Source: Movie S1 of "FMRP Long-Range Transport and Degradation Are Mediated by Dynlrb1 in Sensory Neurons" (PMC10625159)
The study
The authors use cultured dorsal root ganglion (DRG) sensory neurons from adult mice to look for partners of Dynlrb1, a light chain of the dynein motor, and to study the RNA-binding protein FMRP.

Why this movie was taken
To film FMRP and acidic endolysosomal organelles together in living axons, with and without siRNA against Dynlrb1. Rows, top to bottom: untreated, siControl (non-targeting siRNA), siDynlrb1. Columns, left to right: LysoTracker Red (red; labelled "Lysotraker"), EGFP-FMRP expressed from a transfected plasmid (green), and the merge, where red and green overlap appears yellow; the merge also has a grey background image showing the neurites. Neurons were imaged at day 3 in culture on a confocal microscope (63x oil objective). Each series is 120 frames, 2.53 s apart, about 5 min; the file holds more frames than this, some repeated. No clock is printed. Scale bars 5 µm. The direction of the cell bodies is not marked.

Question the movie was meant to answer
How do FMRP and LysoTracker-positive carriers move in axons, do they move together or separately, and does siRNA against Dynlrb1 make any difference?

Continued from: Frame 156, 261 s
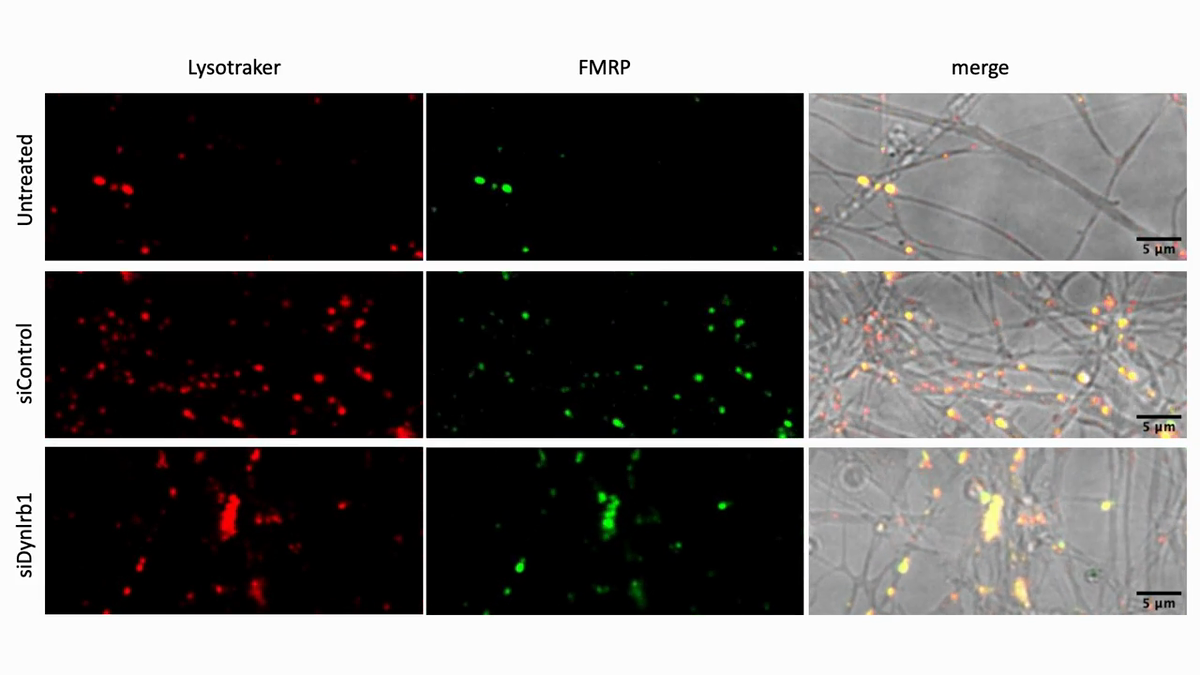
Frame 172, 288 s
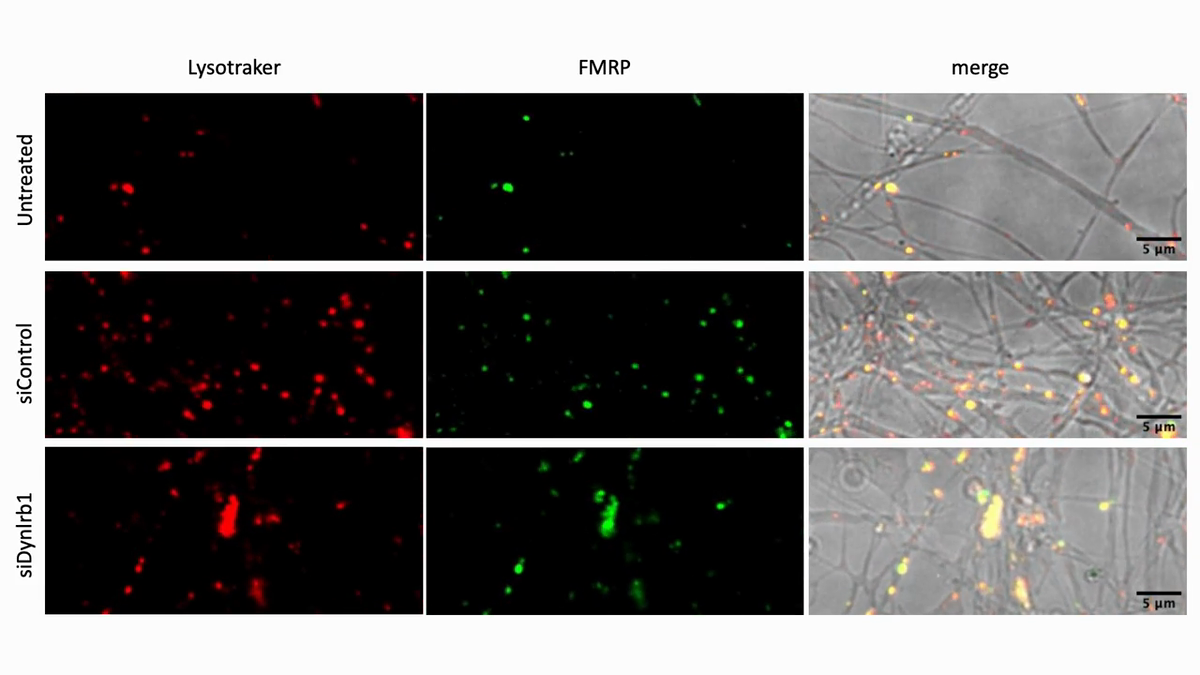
FMRP-bearing endolysosomes in the untreated axons can leave even after minutes at a stop. One of the two docked lobes departs after 261 s, covers about 5 µm in 5 s (1 µm/s) with strong FMRP, and exits by 274 s; its former partner stays. The lobes are therefore separable, and waiting had not disabled the leaver's motors.

On the thick neurite, a LysoTracker organelle with little FMRP parts from a neighbour after 269 s and runs about 19 µm in 14 s (fastest near 1.7 µm/s), while the neighbour stalls after 279 s. Another carrier, FMRP-rich but weak in LysoTracker, enters at the opposite end, heads toward it and slows after 283 s. Such varied ratios argue against fixed bleed-through explaining all overlap, and may reflect differences in acidity, organelle size or FMRP load.

In siControl, a bright double-positive carrier creeps about 4 µm toward a stationary neighbour, then nearly stops.

In siDynlrb1, the main puncta remain fixed, with slight rearrangement around the mass. Their near-complete stillness over almost five minutes, against only a handful of small travelling carriers, supports reduced but not abolished transport, though neurite health remains an alternative.

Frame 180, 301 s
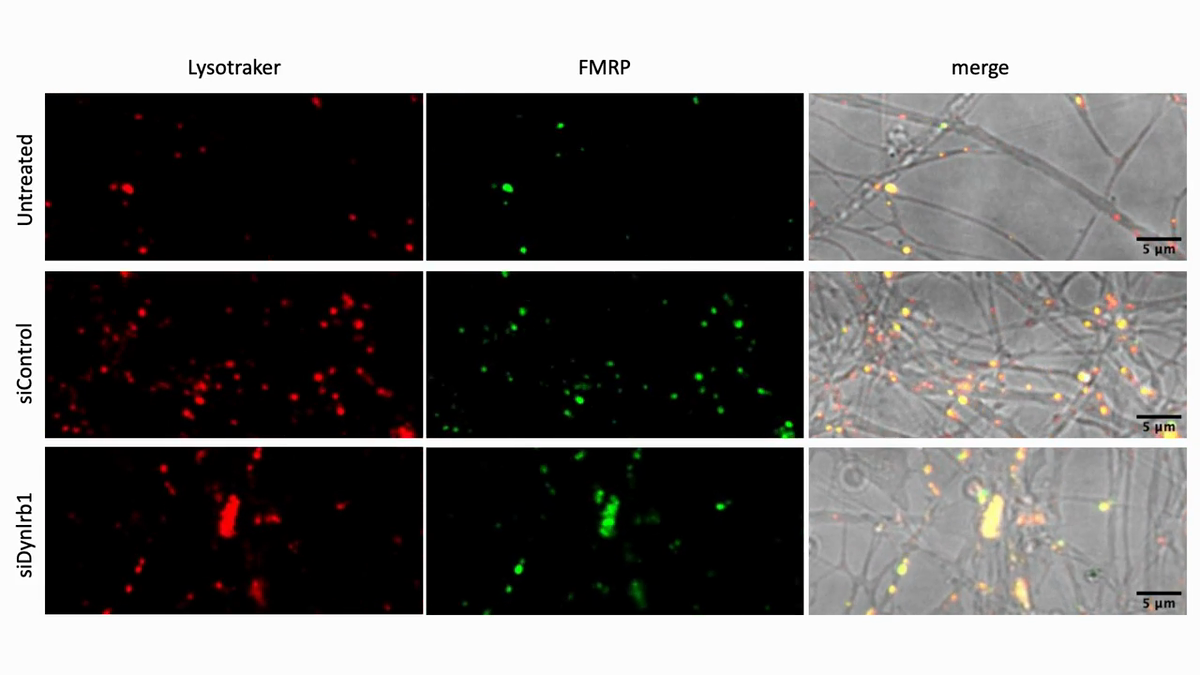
FMRP-bearing endolysosomes and carriers without visible FMRP now travel in opposite directions along the same untreated neurite. The FMRP-rich carrier that slowed earlier moves about 2 µm toward the crossing by 293 s, nearly stops, then adds about 1.5 µm by 301 s. A LysoTracker organelle with little or no visible FMRP comes the other way, overlaps it at 296 s and continues, covering 7 µm at a steady 0.5 µm/s. They apparently pass on parallel tracks, with no visible FMRP transfer. On the thick neurite, another mostly LysoTracker organelle advances about 3 µm, then backs up about 1.5 µm after 299 s. This fits kinesin and dynein both working here, though which serves which direction remains unknown.

In siControl, one double-positive carrier creeps nearly 3 µm after 289 s and another about 1 µm.

In siDynlrb1, a small cluster reshapes but the main puncta stay fixed. Over five minutes only a few small carriers there made long runs, while most organelles never left their places, which supports impaired transport but not a complete block, with the cautions about neurite health and single fields unchanged.

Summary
Axonal endolysosomes appear to carry FMRP as cargo: both signals start, stop and reverse together while microtubule motors, probably kinesin and dynein, move the organelle. In untreated axons, double-positive carriers ran at about 0.3–2 µm/s, one covering 18 µm between 7 and 27 s and another 32 µm in the opposite direction (220–235 s), with pauses and a reversal (after 17 s). They overtook one another (5–7 s), bunched and separated (131–136 s), and stopped beside a stationary organelle near a neurite crossing (by 101 and 163 s). Lobes there later left, by 146 and 266 s, favouring reversible contact over lasting fusion. Some LysoTracker organelles ran with little or no visible FMRP (42, 168, 198 s).

In siControl, many organelles stayed put, but FMRP carriers still made runs of several micrometres in both directions (42, 59, 158, 198 s). In siDynlrb1, the main puncta held position from 0 to 301 s, beside large double-positive masses of uncertain origin. A few small carriers still travelled: one double-positive carrier ran about 16 µm at 0.9 µm/s (25–43 s), another moved about 7 µm (35–51 s), a third reversed (46 s), and a dim one crept about 17 µm along the field edge (172–248 s).

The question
The movie answers partly. FMRP and LysoTracker carriers often move together: matched shifts recur in untreated axons (2–27, 62, 146 s), siControl (42, 158, 172–173 s) and the few siDynlrb1 runs (25–51 s). Some LysoTracker organelles move without detectable FMRP, so the association is not universal. Varied signal ratios (288 s) make bleed-through an unlikely sole explanation. On stationary siControl organelles the FMRP signal more than doubled while LysoTracker barely changed; loading, relief of acid quenching or a dye product could do this, so static overlap is weaker evidence than shared movement.

Dynlrb1 siRNA coincides with much rarer movement, not its loss. Of bright double-positive organelles, about 34% in untreated and 19% in siControl had left their place within 10 s, against about 1% in siDynlrb1 outside the masses (39%, 18% and 6% when dim and FMRP-poor ones are counted). siControl itself is less mobile than untreated, so it is the fairer comparison. One field per condition, no visible measure of knockdown, LysoTracker fading (about 40% in siDynlrb1, which hides late dim carriers) and possibly unhealthy neurites prevent a causal conclusion. Retrograde and anterograde effects cannot be separated.

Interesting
First, FMRP load does not predict speed: at 173–198 s an FMRP-rich carrier crept while FMRP-poor organelles overtook it, yet a large FMRP-rich carrier ran at about 1 µm/s after 224 s. Motor engagement may be set independently of FMRP. Moderately sure; track many carriers against FMRP intensity, and compare FMRP-null axons.

Second, carriers repeatedly stopped at one site by a crossing (101, 163 s), then some left. It could be a tethering point, a microtubule discontinuity or a place of local translation. The repeated stopping is clear, its function a guess; image microtubules, contact-site markers and nascent protein there.

Third, siDynlrb1 seems to change how many organelles move more than how fast: its best double-positive run matched control speed, and most others never started. Dynlrb1 might help dynein engage, or these runs may come from kinesin or from poorly transfected neurons. In adult sensory axons, depleting dynein heavy chain or LIS1 reduced organelle movement in both directions (PMC9025594), so a loss both ways would not be surprising; general neurite damage would look similar. Low confidence, from a handful of runs; use microfluidic chambers to fix direction, mark transfected neurons, follow a viability marker, and rescue with siRNA-resistant Dynlrb1.

